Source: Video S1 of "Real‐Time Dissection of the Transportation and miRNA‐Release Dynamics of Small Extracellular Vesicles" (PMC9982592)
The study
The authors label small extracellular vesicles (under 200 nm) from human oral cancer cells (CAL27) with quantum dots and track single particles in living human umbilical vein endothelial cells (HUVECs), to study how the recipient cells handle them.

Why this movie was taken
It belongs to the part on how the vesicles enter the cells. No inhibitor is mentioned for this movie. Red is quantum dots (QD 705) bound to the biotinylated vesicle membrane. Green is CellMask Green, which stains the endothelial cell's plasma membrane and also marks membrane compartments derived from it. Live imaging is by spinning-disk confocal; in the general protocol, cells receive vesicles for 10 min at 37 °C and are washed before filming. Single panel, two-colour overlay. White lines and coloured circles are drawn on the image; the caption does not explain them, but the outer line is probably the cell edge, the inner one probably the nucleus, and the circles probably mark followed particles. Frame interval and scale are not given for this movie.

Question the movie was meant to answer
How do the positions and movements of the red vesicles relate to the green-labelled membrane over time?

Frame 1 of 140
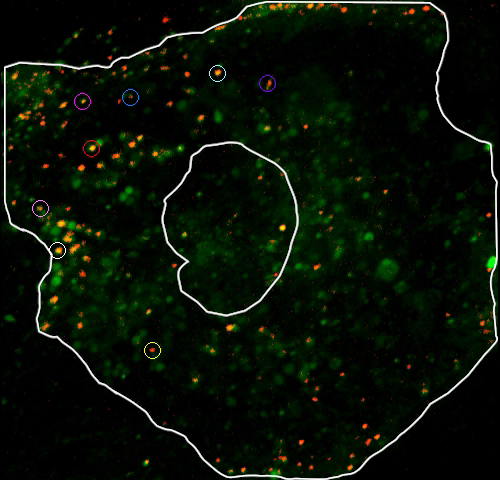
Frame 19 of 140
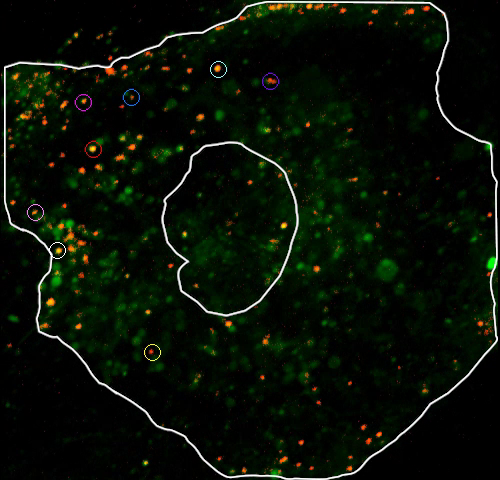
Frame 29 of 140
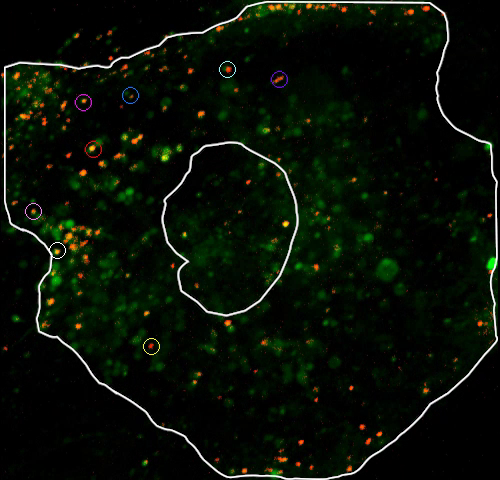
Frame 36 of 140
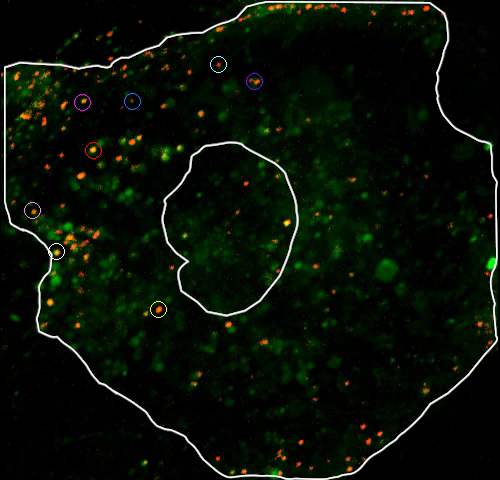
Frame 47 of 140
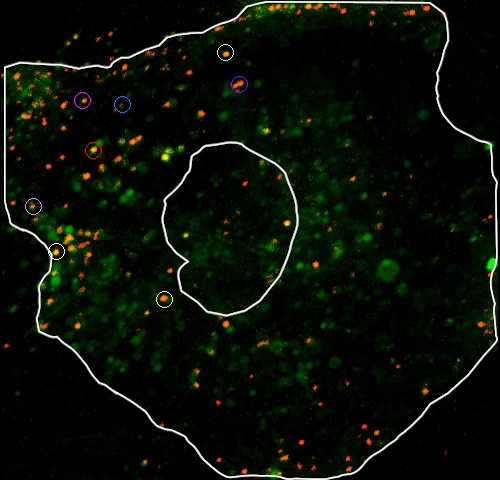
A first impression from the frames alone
A vesicle travels to a nuclear notch that already holds another vesicle, and stays there. Frames: a vesicle already sits near the notch at the start. The inward runner stops once short of the nucleus, follows the nuclear border, stops beside the resident around frames 58-64 and stays to the end as a resolvable pair. Knowledge: nuclear indentations often house the centrosome, and vesicle-bearing late endosomes have been described at nuclear envelope invaginations in other cells. Inference: the notch may be a specific capture site, either centrosomal or a contact with the nuclear envelope. One arrival cannot exclude chance crowding.

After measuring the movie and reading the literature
Vesicle parks beside another near nucleus, outside notch
In one cell, one labelled cancer-cell vesicle runs inward and settles for the rest of the movie next to another vesicle beside the nucleus, but the pair lies outside the drawn nuclear notch, and vesicles elsewhere along the nuclear border also stay throughout.

After being taken up, vesicles from cancer cells travel inside endothelial cells in small membrane compartments. The first reader saw one run to a dent in the nucleus, join a vesicle already there, and stay, and suggested that the dent captures vesicles.

The tests that would settle this could not be run. There is one clear arrival in one cell, so arrival rates cannot be compared, and there is no centrosome, envelope or depth information.

The run and pairing are seen. The yellow-circled particle stays near its start until frame 28, runs inward, pauses about 18 px from the drawn outline at frames 43-52, then meets a resident spot at frames 58-64. Two peaks remain to the end, on average 5.2 px apart, only marginally resolved late.

The location was misread. The pair sits beside the rounded lip below the dent, on average 21 and 17 px from its apex; the runner comes no nearer than 13.7 px, then backs away. The resident moves about 5 px away from the apex before the runner arrives, a shift no larger than at other border spots. The approach is oblique, not along the border. The outline is a fixed hand-drawn polygon without a nuclear stain in this movie.

Staying is not special to this place. Four other tracks within about 14 px of the outline, away from the dent, also last all 117 unique frames. This is limited: the movie's length caps dwell, and those spots were there from frame 1. The track at the dent moves more (4.7 px2) than those four (1.7-3.4), but within the range of all 11 other border tracks (1.7-8.9). Density is not raised just outside the outline and is slightly higher just inside. Lasting close pairs also occur elsewhere. The two spots show little shared motion; tethered endosomes remain possible.

The paper already describes slow-fast-slow transport ending in confined motion near the nucleus, with contacts with acidic compartments. In its Video 4 a particle stops near an existing group on a smooth side, though 33 px from the outline. Work on nuclear-envelope folds (PMC5362417, PMC8363911) concerns endosomes inside folds, identified with markers absent here. Retention by an ER protein (PMC4930482) needs no dent.

I judge this known perinuclear parking beside another endosome (about 0.87). A capture site at the dent is unlikely (about 0.05) and would need centrosome and envelope labels, z-stacks and many arrivals.

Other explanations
(1) Two endosomes tethered or starting to fuse, with no nuclear site; about 0.3 as a contributor inside the main account. For: separation falls from 6-8 to about 4 px, both green-positive. Against: weak x-only displacement correlation, which two-peak fitting could itself produce; axis turns; two peaks remain.
(2) Centrosomal capture; about 0.04. For: minus-end transport ends there and centrosomes can lie in nuclear indentations (background knowledge). Against: no marker, only two particles gather, pair 14-21 px from the apex.
(3) Late endosome docking at a nuclear-envelope invagination (VAP-A/ORP3/Rab7); about 0.01. Against: those folds hold endosomes inside the nuclear perimeter; this pair is outside a hand-drawn concavity; no Rab7 or envelope label.
(4) Other local retention, or the pair lying at a different height from the nucleus; about 0.08; untested.
Separate caveat: about 0.4 that the drawn notch shape is unreliable (static polygon, no nuclear stain in this movie).
(5) Mix-up of two crossing particles; under 0.05 on the arrival itself, since bright runner and dimmer resident are separable in frames 57-64; identity later is less secure.

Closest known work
Nearest: PMC9982592 (source; opened passages and figures): same run then perinuclear confinement and organelle contacts. Left as new: only this one unremarked pair beside a drawn notch, with no new principle.
PMC5362417 (opened passages): CD9-positive EV material in Rab7 late endosomes within nuclear-envelope invaginations, including live imaging; there the endosomes are inside folds with SUN2/Rab7 labels, here the pair is outside the outline with no such label.
PMC8363911 (opened passages): VAP-A/ORP3/Rab7 docking and live Rab7 endosomes in nuclear-envelope folds of SW480; same difference.
PMC4930482 (opened passages): RNF26 at the ER retains vesicles in a perinuclear cloud, a general reason for slow perinuclear endosomes without any notch.
PMC8186482 (opened passages): tethered late endocytic organelles and kiss-and-run by EM in HeLa; close organelle pairs are a known kind.
Not opened, search abstracts only: PMC6362069 (slow-fast-slow QD-labelled virus), PMC8316374 (SNX19 tethers endolysosomes to ER).

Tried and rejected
Drift check: uninformative because of static annotations. Duplicate frames removed. Rigid-pair test: not supported. Enrichment just outside the border: none; just inside slightly higher, 0.95. Notch-specific staying: not seen, but limited by movie length and by residents present from frame 1. Two tracks at (276,159) and (289,171) begin at frames 53 and 75; whether they are arrivals, focus changes or link breaks was not resolved. Colour gain at capture: rejected, it happens during the run. Video 4 endpoint: circle 33 px from a smooth outline at frame 181, spots at 8.2 and 8.5 px, 12 within 40 px. Video 3's particle was still well short of the nucleus at frame 416. Six literature searches returned no paper describing EV capture at a single nuclear notch.

